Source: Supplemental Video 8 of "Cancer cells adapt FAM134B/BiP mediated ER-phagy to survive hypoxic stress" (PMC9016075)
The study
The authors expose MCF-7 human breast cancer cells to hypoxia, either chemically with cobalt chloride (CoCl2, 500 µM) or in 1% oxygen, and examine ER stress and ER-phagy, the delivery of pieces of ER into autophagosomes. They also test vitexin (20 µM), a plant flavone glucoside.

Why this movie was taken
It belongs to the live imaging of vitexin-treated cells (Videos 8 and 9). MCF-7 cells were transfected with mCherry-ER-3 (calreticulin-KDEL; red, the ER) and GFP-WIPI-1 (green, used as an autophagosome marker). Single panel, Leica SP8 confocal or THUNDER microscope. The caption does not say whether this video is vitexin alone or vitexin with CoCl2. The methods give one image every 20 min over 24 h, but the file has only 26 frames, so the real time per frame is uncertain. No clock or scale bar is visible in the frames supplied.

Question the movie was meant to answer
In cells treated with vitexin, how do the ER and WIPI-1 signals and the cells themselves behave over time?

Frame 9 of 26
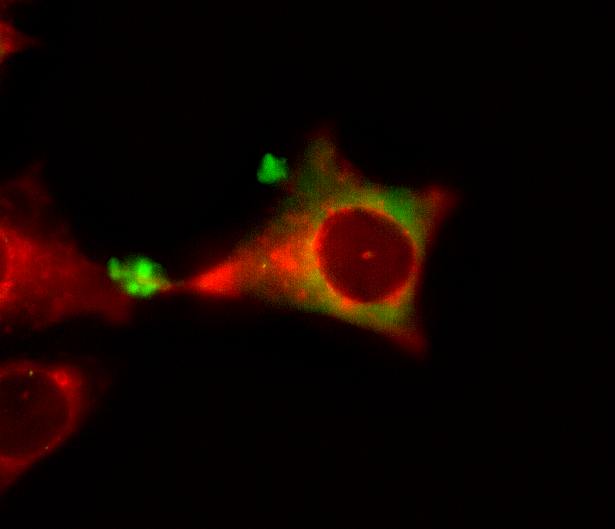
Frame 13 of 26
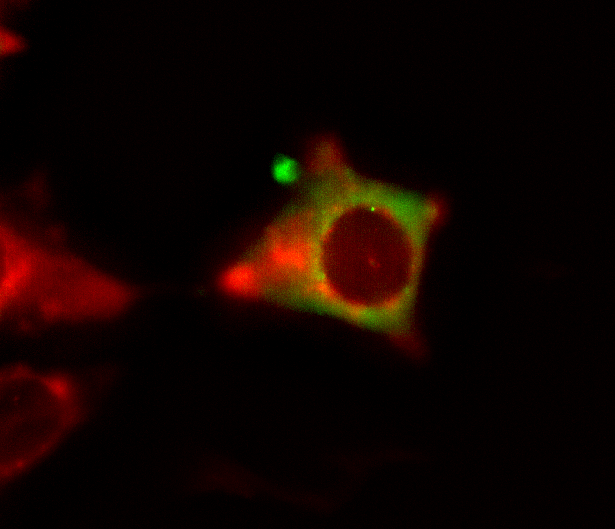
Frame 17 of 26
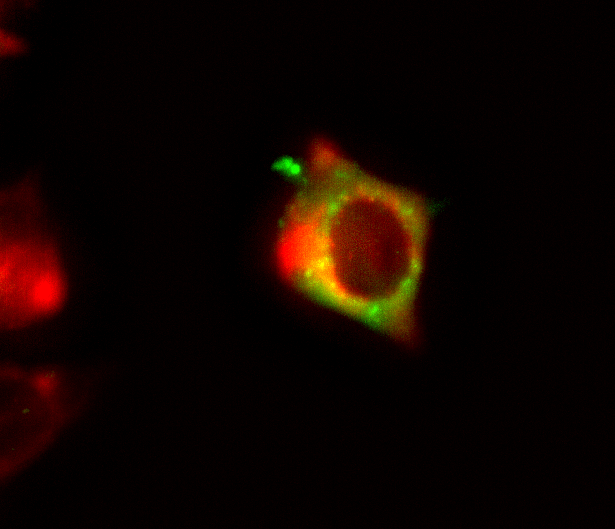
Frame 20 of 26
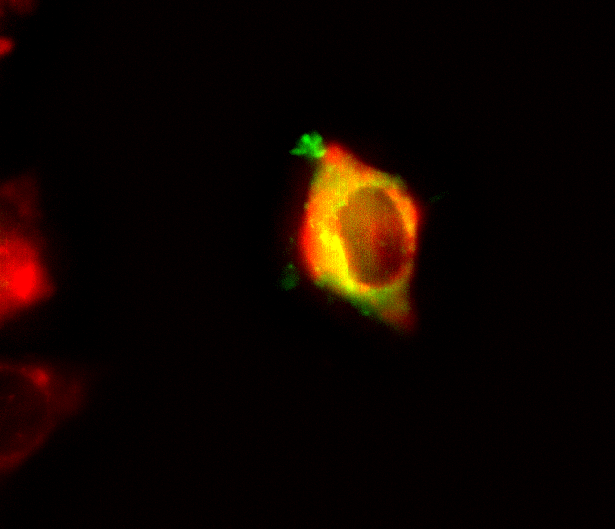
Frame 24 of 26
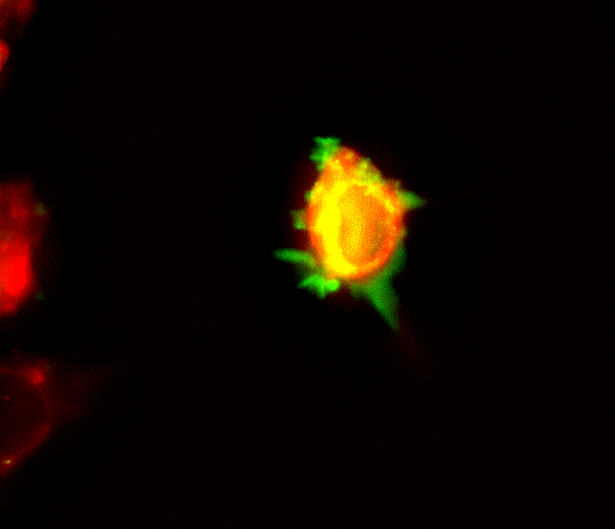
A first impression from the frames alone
WIPI-1 puncta appear as the cell loses its tether to the neighbour and collapses its process. WIPI-1 is almost wholly diffuse until about frame 14, then puncta and patches appear in frames 15-18. This is the same short window in which the thread between the cells breaks and the process collapses into an ER mound. Loss of matrix attachment is known to induce autophagy in other epithelial cells, so detachment may trigger the puncta rather than the drug acting directly. A second possibility is that they are endosomes or macropinosomes made from membrane recovered with the ruffle that vanished by frame 13, because PI3P-binding proteins can also mark endosomes. The coincidence comes from one cell, so the causal order is a guess.

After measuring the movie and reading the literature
Autophagy-marker spots appear as a cell pulls in
In one drug-treated breast cancer cell, spots of an autophagy marker rise about threefold around the time its thread to a neighbouring cell breaks, but cells in sister movies have such spots while still spread, so losing the thread is not needed to make them.

No test of cause could be run: there is one cell, one plane, no second autophagy or endosome marker and no cut without drug. What follows separates what is seen from what is inferred.

The cell in Video 8 is joined to a neighbour by a thin ER-containing thread, visible at frame 13 and open at frame 14, although its process was already shortening. Strong WIPI-1 spots average 2.7 per frame in frames 1-14, 9.2 in frames 15-19 and 3.1 afterwards. The rise holds at cut-offs from 8 to 20%, is absent from the ER channel, is not reproduced by squeezing or brightening earlier frames, and does not follow focus. The observation is confirmed in 1 of 1 cell, with limits: a few spots exist earlier, at looser cut-offs the rise begins at frames 12-13, before the break, and at 5% there is no clear step. The spots are not concentrated on the retracting side (28 of 46, against 30 of 38 earlier).

The proposed cause fares badly. In 3 of 3 readable sister movies spots are present without retraction. In Video 5 one spread cell rises from about 5 to 14 spots, though fading diffuse GFP may account for part of this. In Video 6 a spread cell has many from frame 1. In Video 9, also vitexin, 14-20 spots precede process shortening and do not increase with it; they vanish after rounding, when diffuse GFP brightens and may hide them. Video 3 was too faint to use. Treatments differ, so this argues against retraction as a requirement, not against an effect in this one cell.

Published detachment-induced autophagy concerns cells in suspension over hours, with SRC/FAK-AMPK as one link: a weak precedent for one lost thread.

Spot identity is open. About half lie near the edge without ER signal, on a surface that later carries green spikes; some are probably bumps. WIPI1 also acts on endosomes, and a ruffle disappears by frame 13, but no endosomal share was tested. Thickening may bring spots into the plane.

My reading (inference, about 60%) is that spots and retraction are parallel signs of a stressed, treated cell approaching collapse. The paper already says that vitexin-treated cells accumulate autophagosomes and die in Videos 8 and 9, without plotting it in the figures viewed. What is added is the approximate timing and the transience, in one cell.

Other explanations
1) Loss of tether/adhesion triggers WIPI-1 recruitment in this cell: about 10%. For: break at 14, strong spots step up at 15. Against: with looser cut-offs the rise starts at 12-13, before the break; shortening came first; no bias to the retracting side; the lower right corner looks still anchored to about frame 19, so it is not whole-cell detachment; Videos 5, 6, 9.
2) Endosomes/macropinosomes from the resorbed left ruffle: about 10%. For: ruffle shrinks at 12 and is gone at 13, weak spots rise at 12-13; WIPI1 acts on endosomes. Against: no ring-shaped vesicles resolved, no left-side bias. Not testable without a fluid marker.
3) Surface bumps or retraction stubs filled with cytosolic GFP, with cell thickening, as the main source: about 15%. For: 22 of 46 spots are near the edge, red contrast near 0, obvious spikes from frame 21. Against: spots further in also rise threefold; squeezing does not reproduce them.
4) Focus, brightness, display, or spots brought into the plane by thickening: about 5%; the last cannot be excluded without a z-stack.

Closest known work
Nearest, opened: PMC8748688: prostate cancer cells in suspension, LC3-II rises within 8 h, LC3 puncta at 24-48 h; same idea that detachment induces autophagy, but whole cells, hours, LC3. Left as new: only the timing and transience of WIPI-1 spots around one thread break, in one cell. PMC9016075 (source, opened): same movie, autophagosomes accumulate and cells die; no timing. PMC9138664 (opened): SRC/FAK-AMPK link between detachment and autophagy; commentary, no process retraction. PMC9108610 (opened in part): PROPPINs incl. WIPI1 act on endosomes. Abstracts only: PMC5356678 and PMC5790463, vitexin suppresses autophagy and induces apoptosis; PMC5762521, vitexin autophagic death. PMC2262958 was not available and is not relied on.

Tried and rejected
First detector pooled neighbouring cells and gave flat counts (about 100 per frame): discarded. Second and third counted edge, nuclear-rim and ruffle peaks; they show a weaker, earlier and more gradual rise. Ring-contrast detector kept; its 12% cut-off was chosen after viewing, so the range is reported. An injection test was run on the third detector only (10-15 of 15 recovered), not on the one kept. Rejected: 'wholly diffuse' before frame 14; a retracting-side preference. In Video 5 only frames with the upper cell segmented alone were used; its lower cell was merged with red cells and not analysed. Video 6 counts were cut off by the print limit, so it is described by eye. Real time per frame is unknown.

